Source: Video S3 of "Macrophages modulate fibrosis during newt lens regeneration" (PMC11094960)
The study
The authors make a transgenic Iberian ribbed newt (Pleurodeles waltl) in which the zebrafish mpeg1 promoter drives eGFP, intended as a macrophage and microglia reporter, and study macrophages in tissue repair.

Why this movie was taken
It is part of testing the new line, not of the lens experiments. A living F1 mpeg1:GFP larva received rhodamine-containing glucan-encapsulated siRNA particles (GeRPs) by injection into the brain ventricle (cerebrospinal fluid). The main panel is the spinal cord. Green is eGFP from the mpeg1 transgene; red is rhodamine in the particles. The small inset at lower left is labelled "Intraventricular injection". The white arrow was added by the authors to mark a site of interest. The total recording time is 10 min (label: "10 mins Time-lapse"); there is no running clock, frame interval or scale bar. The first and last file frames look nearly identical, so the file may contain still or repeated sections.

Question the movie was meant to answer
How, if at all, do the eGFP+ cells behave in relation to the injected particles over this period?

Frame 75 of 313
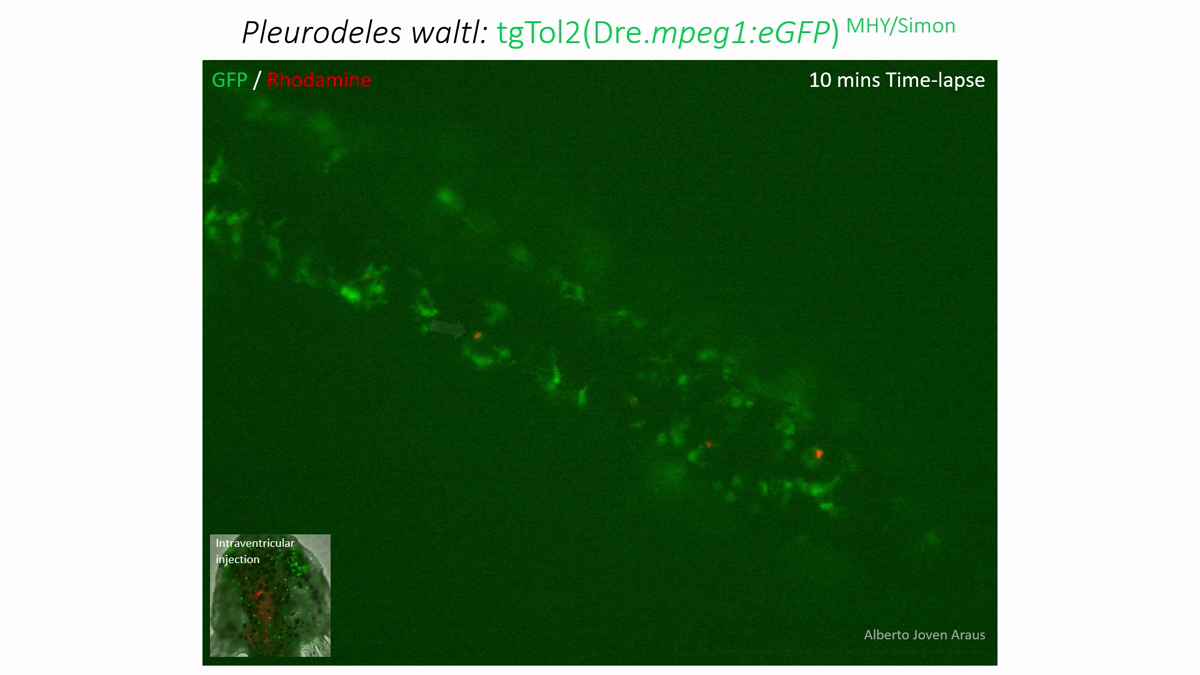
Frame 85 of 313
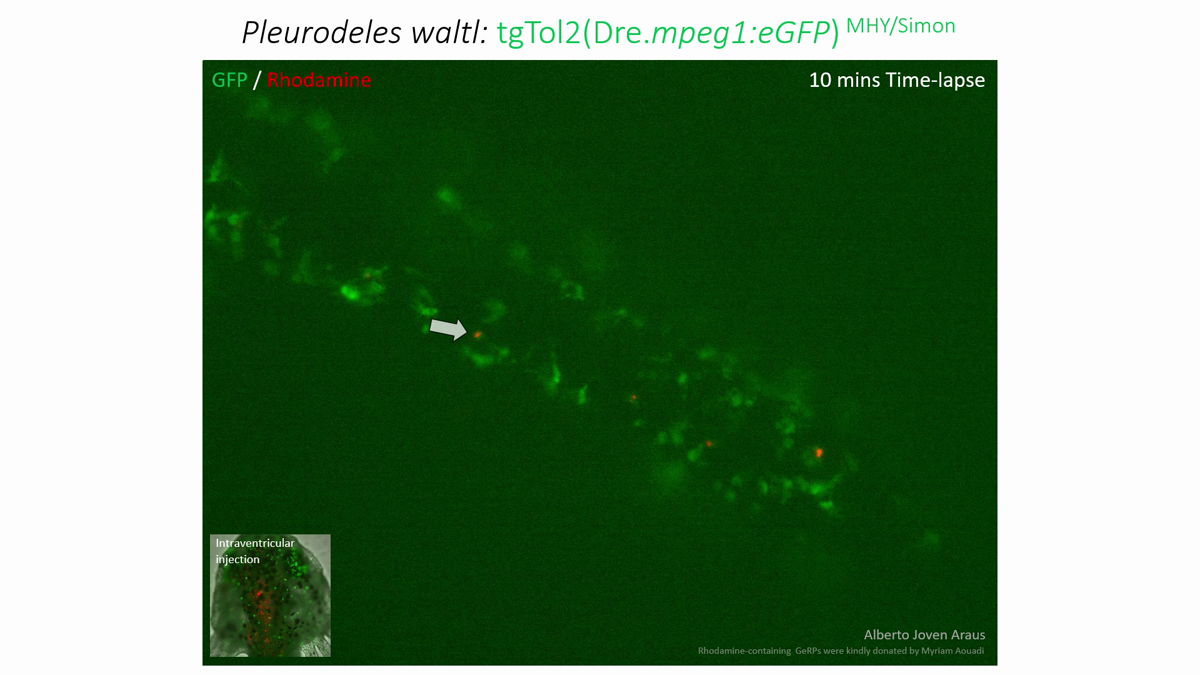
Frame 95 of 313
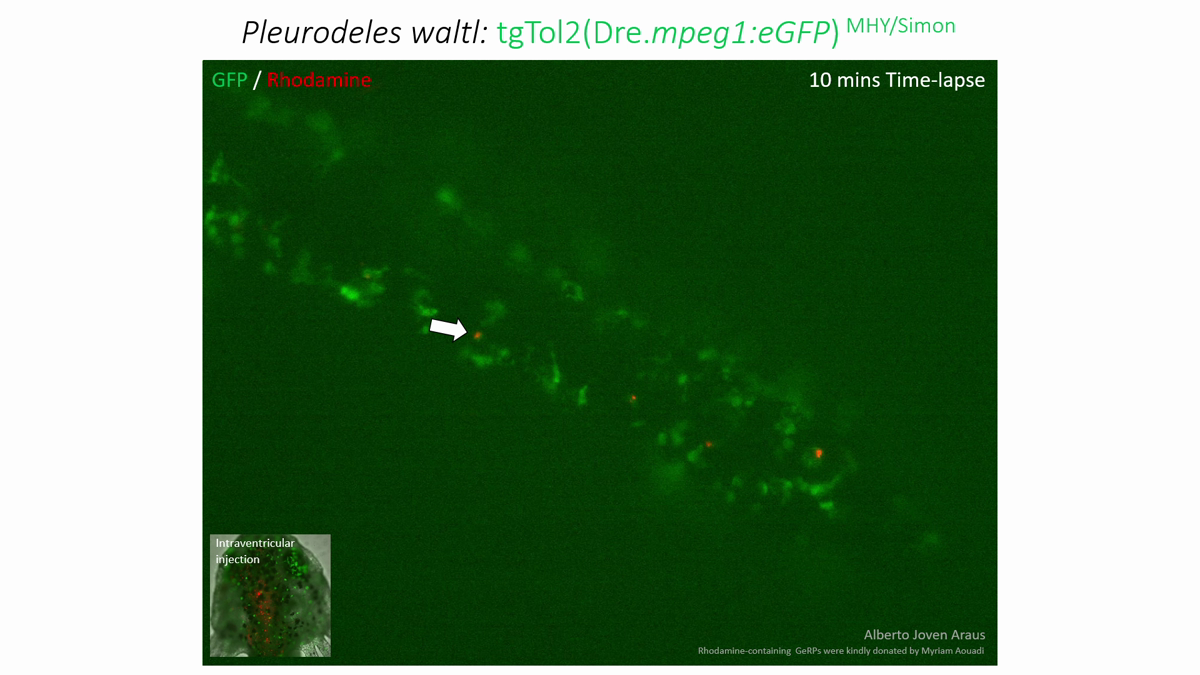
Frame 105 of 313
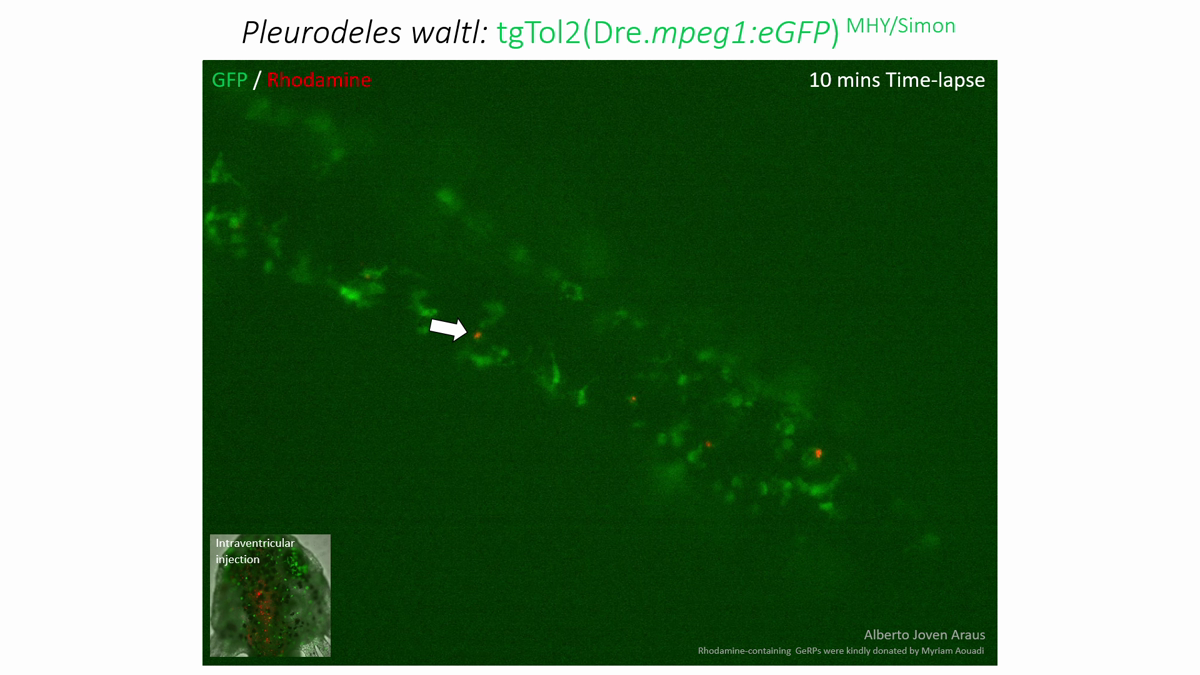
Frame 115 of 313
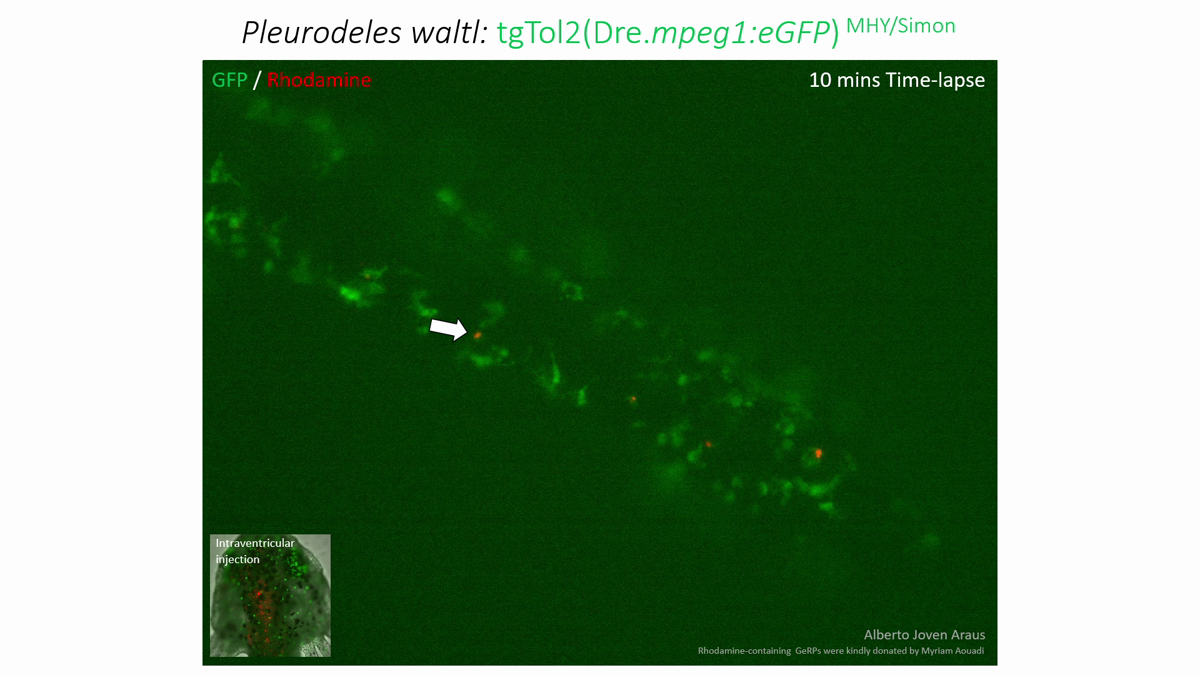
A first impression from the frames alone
An arm reaches the particle, eGFP collects there, and the arm then disappears from the cell-body end. Seen: the tail lengthens toward the rhodamine (75-124), reaches it (about 136), and swells on one side (152-186). The stalk then parts near the original body (176-196) and its remnant shortens toward the particle, while the crescent body becomes a small oval. An ordinary retracting process would shorten from its tip. Known: in zebrafish brain, microglia can form phagosomes at branch tips and then move them to the cell body; here the particle is not brought back. Inference: the cell may be relocating onto a fixed target, may be joined by an unresolved tether, or may have shed a fragment. It may also be two overlapping cells, one of which crawled away. This is the clearest event in the movie, but engulfment is not shown.

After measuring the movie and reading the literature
Stretching immune cell leaves part behind, probably a neighbour
In a living newt larva, what looks like one immune cell stretching an arm to a red particle and parting from it is, in this single event, most simply read as one of two overlapping cells crawling to the particle while the other stays put, though this movie cannot prove that there were two cells.

This rests on one event, at 1 of 5 red spots measured in one larva, and the tests that would decide it (nucleus, membrane, z-stack) cannot be run on this file.

What is seen is real. In the spinal cord, the lower horn of a crescent-shaped eGFP+ body lengthens toward a stationary rhodamine particle, touches its upper-left side, and a bright mass gathers there. The stalk parts near the old body and its remnant shortens toward the particle, leaving a small oval behind. The movie holds about 20 distinct images, and its opening is a still of the last one. Drift is about a pixel and total light nearly flat, so artefact is unlikely.

Why would an arm vanish from its base? The light suggests an ordinary answer. The part of the oval clear of the lobe keeps its brightness throughout; a simulated 20% loss would have been detected, a 10% loss would not. The rest behaves as one object of roughly constant light whose centre moves from 24.6 to about 7 pixels from the particle. A bright front travels ahead and the trailing edge follows. It is as bright in total as the oval and grows new horns. The simplest reading is two overlapping cells, one of which crawls away and pulls in its tail. That is inference, about 65%.

Some measurements point the other way. Over its whole area the oval loses 7-9% in amplitude, and its outline shrinks; overlap with the departing lobe explains this, but so would modest draining. A single cell whose soma kept its light while a lobe left would look the same. No soma is seen in the stalk.

The role of the particle is untested. One measured neighbour relocated about 20 pixels with no particle at its destination, so the meeting may be chance. Engulfment is not shown: green rises strongly on 1 of 4 sides and little over the particle. Faint green on the far side beforehand suggests another cell may already have touched it.

The event was not found around the arrow of Video S2, and Video S1 cannot test it. The paper reports the approach, cautiously ('to potentially initiate phagocytosis'), but not the parting; Fig. 1D-F and Additional file 2 do not show it. The nearest paper opened, PMC4553390, describes zebrafish spinal-cord microglia extending protrusions and then shifting the whole body to a target. What remains new is a newt example with an injected particle, and possibly the parting, if a nuclear reporter showed one cell.

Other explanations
1. One cell parts in two, leaving a fragment at the particle or at the old site (about 18%). For: stalk continuous with the crescent, then parts; whole-oval amplitude falls 7-9%. Against: no draining of about 20% or more in the clear part; pieces about equal and the moved one is active. Not excluded: no nuclear marker.

2. One cell with an intact arm out of focus or too thin to see (about 12%). For: widefield image, no z-stack; a faint tether would sit below the gap level of 4-7 grey levels. Against: total light is accounted for without it, and the remnant's trailing edge sweeps toward the particle.

3. Codec, splice, drift or bleaching artefact (under 5%). Against: about 20 independent images, small drift, near-flat total light.

Separate question, attraction by the particle or chance meeting: cannot be tested with 1 arrival; 1 measured neighbour moved without a particle at its destination.

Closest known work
NEAREST OPENED: PMC4553390 (passages). Zebrafish spinal-cord microglia extend protrusions toward an ablated neuron, 'therefore shifting the whole microglia body toward the lesion site'; about 30% patrol without a trigger. Same: organ, process first and body after, unprompted motility. Differs: dying neuron rather than particle, confocal, engulfment shown. Left as new: only a newt example with an injected particle, and possibly the parting, if it was one cell.

PMC9674339 (opened, passages): zebrafish brain microglia engulf at branch tips or soma, and migrate to targets when dynamic microtubules are lost. Differs: engulfment and centrosome seen.

PMC13117700 (search opening only): macrophage membrane extension coupled to directional migration, on microneedles.

PMC13419584 (search opening only): neutrophil cytoplasts lacking nuclear signal in vivo; nearest precedent found for the fragment reading.

PMC3597770: not in the open collection.

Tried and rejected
Drift, splicing and bleaching as causes. Draining of roughly 20% or more from the clear part of the oval (with injected-loss control); smaller draining is not rejected. Engulfment: green gains on 1 of 4 sides. Repeat at the other 4 red spots of Video S3: none shows an arriving arm; the one at x 634, y 397 gains green NW (8 to 26) but the small cell carrying or abutting it shifts. Template fit on the lower-right half of the oval is unreliable, because its trend reverses with the shift rule. First neighbour track used wrong coordinates, corrected in a check.

